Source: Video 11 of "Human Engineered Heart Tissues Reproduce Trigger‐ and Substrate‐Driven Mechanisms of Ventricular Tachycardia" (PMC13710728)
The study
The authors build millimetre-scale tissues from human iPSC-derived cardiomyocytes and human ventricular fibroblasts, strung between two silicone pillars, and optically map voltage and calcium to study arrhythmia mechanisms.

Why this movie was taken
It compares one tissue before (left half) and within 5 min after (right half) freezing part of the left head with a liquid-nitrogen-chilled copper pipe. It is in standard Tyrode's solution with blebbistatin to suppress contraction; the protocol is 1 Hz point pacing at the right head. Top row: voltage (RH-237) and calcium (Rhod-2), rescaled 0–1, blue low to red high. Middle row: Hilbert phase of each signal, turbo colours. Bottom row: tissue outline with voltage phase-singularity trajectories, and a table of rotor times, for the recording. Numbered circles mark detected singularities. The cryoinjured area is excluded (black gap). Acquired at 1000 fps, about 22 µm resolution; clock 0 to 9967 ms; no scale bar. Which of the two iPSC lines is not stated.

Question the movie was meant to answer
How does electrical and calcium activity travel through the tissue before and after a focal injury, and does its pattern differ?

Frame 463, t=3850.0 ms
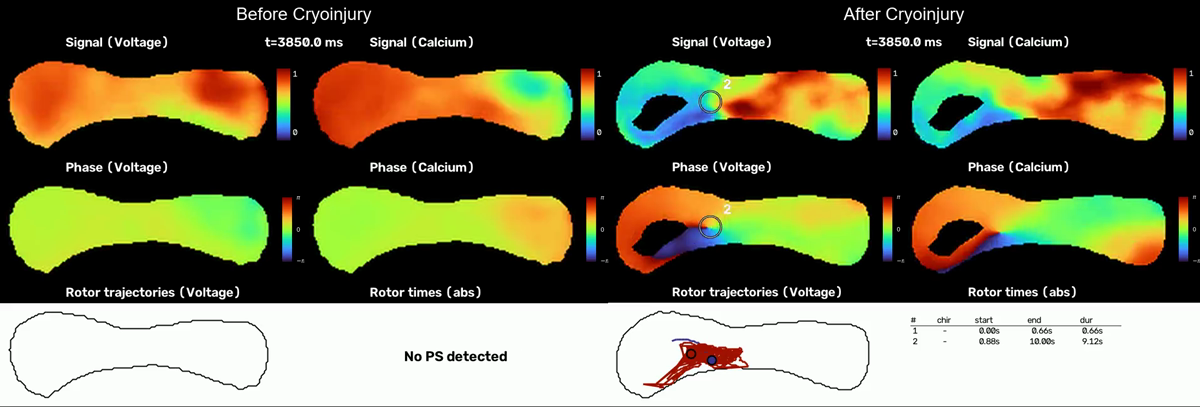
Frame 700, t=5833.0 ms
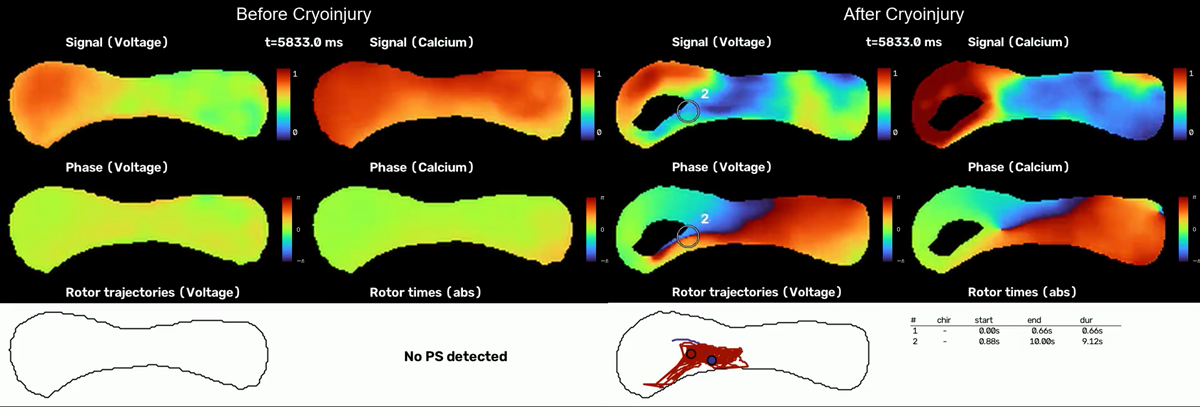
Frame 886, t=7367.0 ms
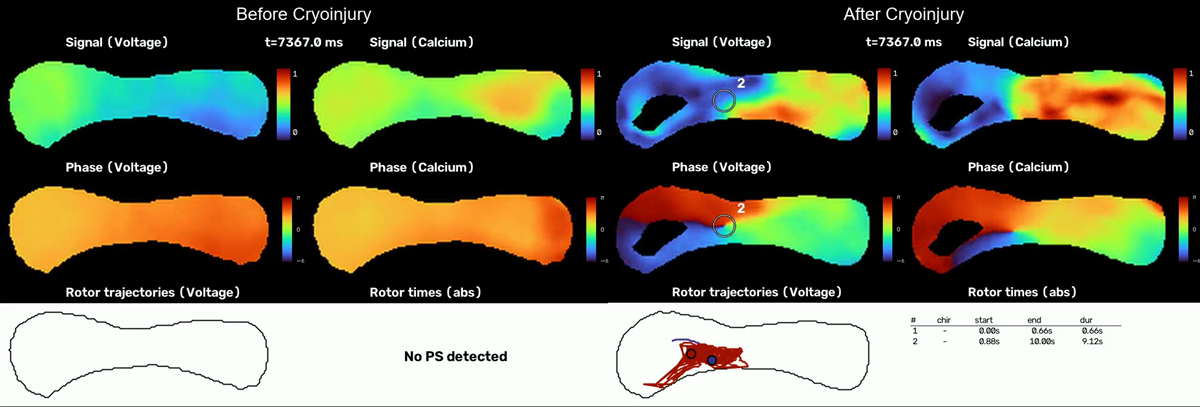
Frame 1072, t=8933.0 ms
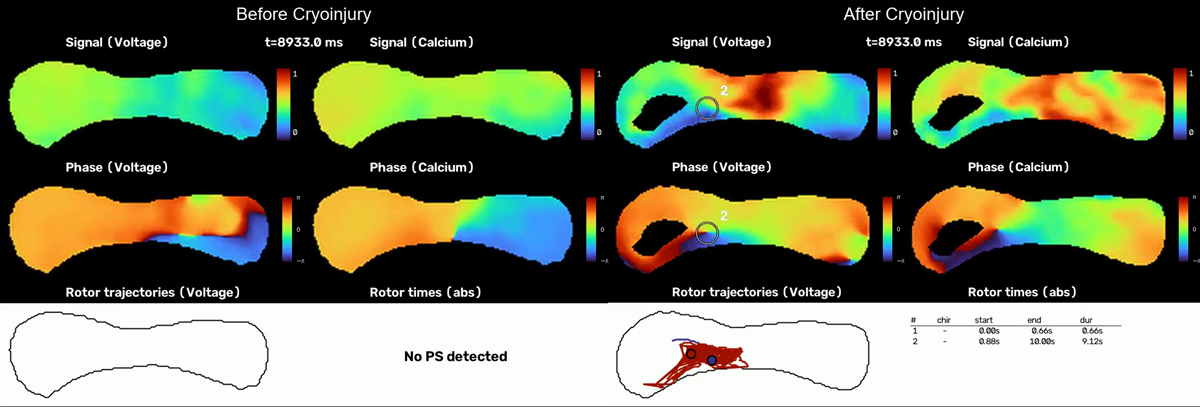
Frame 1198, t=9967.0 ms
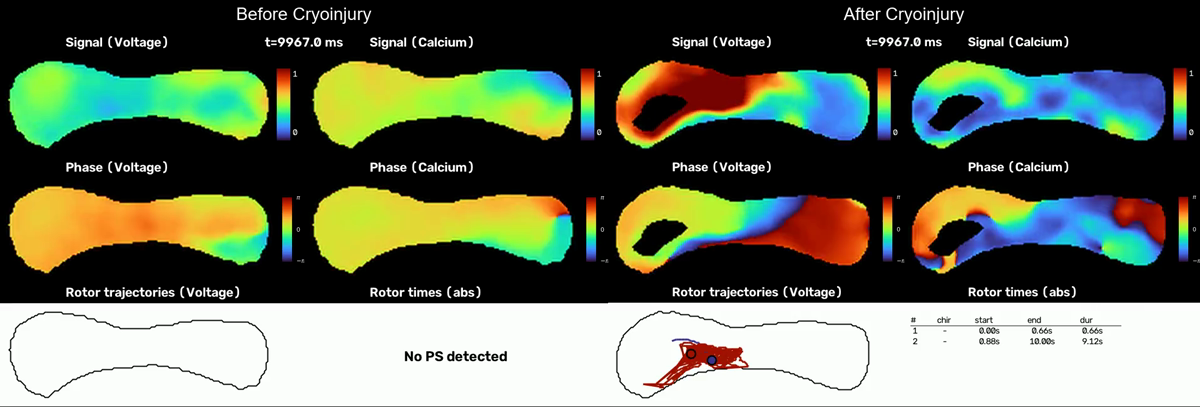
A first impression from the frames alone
Early beats reach the opposite head at a nearly fixed interval, whatever their timing at the source. The noted upstroke times give source coupling intervals of about 230, 250, 335 and 265 ms for the beats near 3.94, 5.94, 7.11 and 8.94 s. Their crossing times are about 230, 200, 115 and 185 ms. Each pair sums to about 450–460 ms, so the earlier a beat starts, the longer it takes to cross, almost one for one. The kymograph through the opposite head agrees: all four beat pairs are about 44–47 frames (370–390 ms) apart. Ordinary slowing from incomplete sodium-channel recovery need not give such an exact trade-off. It suggests that the front is limited by the repolarization tail of the previous wave, so the opposite head's recovery time, not the source, sets its interval. This would hide prematurity from distal tissue, and may help explain why early beats did not start re-entry before injury.

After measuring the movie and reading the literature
Early beats lose their earliness crossing the tissue
In one lab-grown strip of human heart muscle, four early beats began about 250 to 330 ms after the previous beat but slowed on the way, so that all four reached the far end about 365 to 390 ms after it; three of the four fall on a 1-second rhythm and are probably pacing pulses that landed soon after a natural beat.

Untested first: why the beats slow. The movie offers no programmed early stimuli, no stimulus marker and no manipulation of recovery, so every cause below is inferred, from one tissue and four beat pairs.

What is seen. Before injury, a source near the right-head corner drives the strip at irregular, mostly shortening intervals (939 to about 790 ms). Four early beats follow 247, 262, 331 and 268 ms after an intrinsic beat. All four reach the far head later relative to that beat, at 392, 374, 367 and 364 ms. Calcium and three upstroke thresholds agree. The first reader's timing is therefore right in 4 of 4.

What does not follow is an exact trade-off. The constant sum and the constant far interval are one fact, because the first beat's crossing time hardly varies. Three source intervals are clustered, the slope changes from -0.04 to -1.31 depending on the pair omitted, and the earliest beat arrives with the longest interval.

Three of the four early beats, plus one at the end of the recording, lie on a 1000 ms grid within 4 ms; shuffled beat intervals do this in 0.4-1.4% of trials. They are probably the 1 Hz stimuli. Start site does not help, since intrinsic beats begin at much the same corner. The beat at 7106 ms remains unexplained.

In the three grid-locked pairs the right half re-activates quickly and the delay is gained mainly at the neck, in tissue still at about 0.4 of its peak voltage. In the far head, take-off is at 0.19-0.24 of peak in 4 of 4. This fits waiting for recovery. It speaks against a front that rides one repolarisation level, and it does not single out the far head as the limit. The fourth pair slowed by only about 35 ms.

Elsewhere, drug-treated tissues slow along the strip in 2 of 2 movies, but the far interval resists shortening in 1 of 2; in the other it tracks the source. Where it resists, block follows, which gives no support to protection from re-entry.

The source paper plots a similar early beat in its drug model (Supplementary Figure 8) without measuring the lengthening; main Figure 8 could not be opened. The nearest paper opened, PMC4267181, already predicts both the lengthening and the overcompensation. What is left is a measured example, larger than in that model, in one undrugged human engineered tissue.

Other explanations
1. Smooth conduction-velocity restitution, no tail-locking. For: delay over x 120-45 falls as entry interval rises (311: 84; 314: 69; 352: 40; 366: about 40 ms). Against a one-curve 1D version: trajectories cross (247 ms at source ends longest). But an ionic cable also crosses, so this is largely the same mechanism better worded. 55%.
2. Neck geometry, or detour round unrecovered upper-right tissue. For: pair 1's upper right stays at high voltage and S2 runs along the lower edge. Against: S1 crosses the neck without such delay in 4 of 4. As contributor 35%.
3. Broad direct capture of the right half by the stimulus, so the source is an area. For: calcium nearly simultaneous over x 250-160 in 3 of 4. 40%; does not change far intervals.
4. Pair 3 is a delayed exit of a weak local response to the 6948 ms stimulus. For: faint local rise at 6933-6966 and calcium regrowth about 7000-7066 ms. Against: very small signals. 30%.
5. Display, blur or motion artefact. For: 1-99% scaling, sigma 4 blur, slow humps in the right head. Against: two dyes and three thresholds agree. 3%.
6. Apparent constancy is arithmetic plus few, clustered intervals. For: n = 4, three clustered, unstable slope. Likely for the exact law (85%), not for the lengthening.

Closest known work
PMC4267181 (opened), nearest: ionic model of premature impulses in infarcted myocardium. They become less premature and faster with distance, and the shortest coupling (198 ms) can give a longer far interval than 200 ms. Same direction and same overcompensation. Differs: simulation, fixed S1 train, gain about 6-8 ms at S1S2 200 ms against 36-145 ms here.
PMC13710728 (source, opened): Supplementary Figure 8 shows a similar early beat in aLQTS, unquantified.
PMC13213602 (opened): human atrial extrastimuli between relative and effective refractory periods prolong conduction; no far-interval comparison in the passages read.
PMC3761165: not opened, abstract opening only.
Left as new: the measured interval gain in 4 pairs of one undrugged engineered tissue, and its neck location in 3 of 4.

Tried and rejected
- Scaling or threshold artefact: two dyes, three thresholds agree. Repeated frames: none.
- Exact one-for-one law: not established; slope depends on which pair is left out.
- Front locked to one repolarisation level along the path: take-off falls from about 0.45 to 0.2.
- Even slowing over the strip: rejected in 3 of 4.
- All early beats ectopic: 3 of 4 are on a 1000 ms grid. Separating intrinsic from grid beats by start site: failed.
- General rule in these tissues: against in S8.
- Protection from re-entry: no evidence; in S6 slowing precedes block.
- Whether the far head alone sets the interval: no test available.

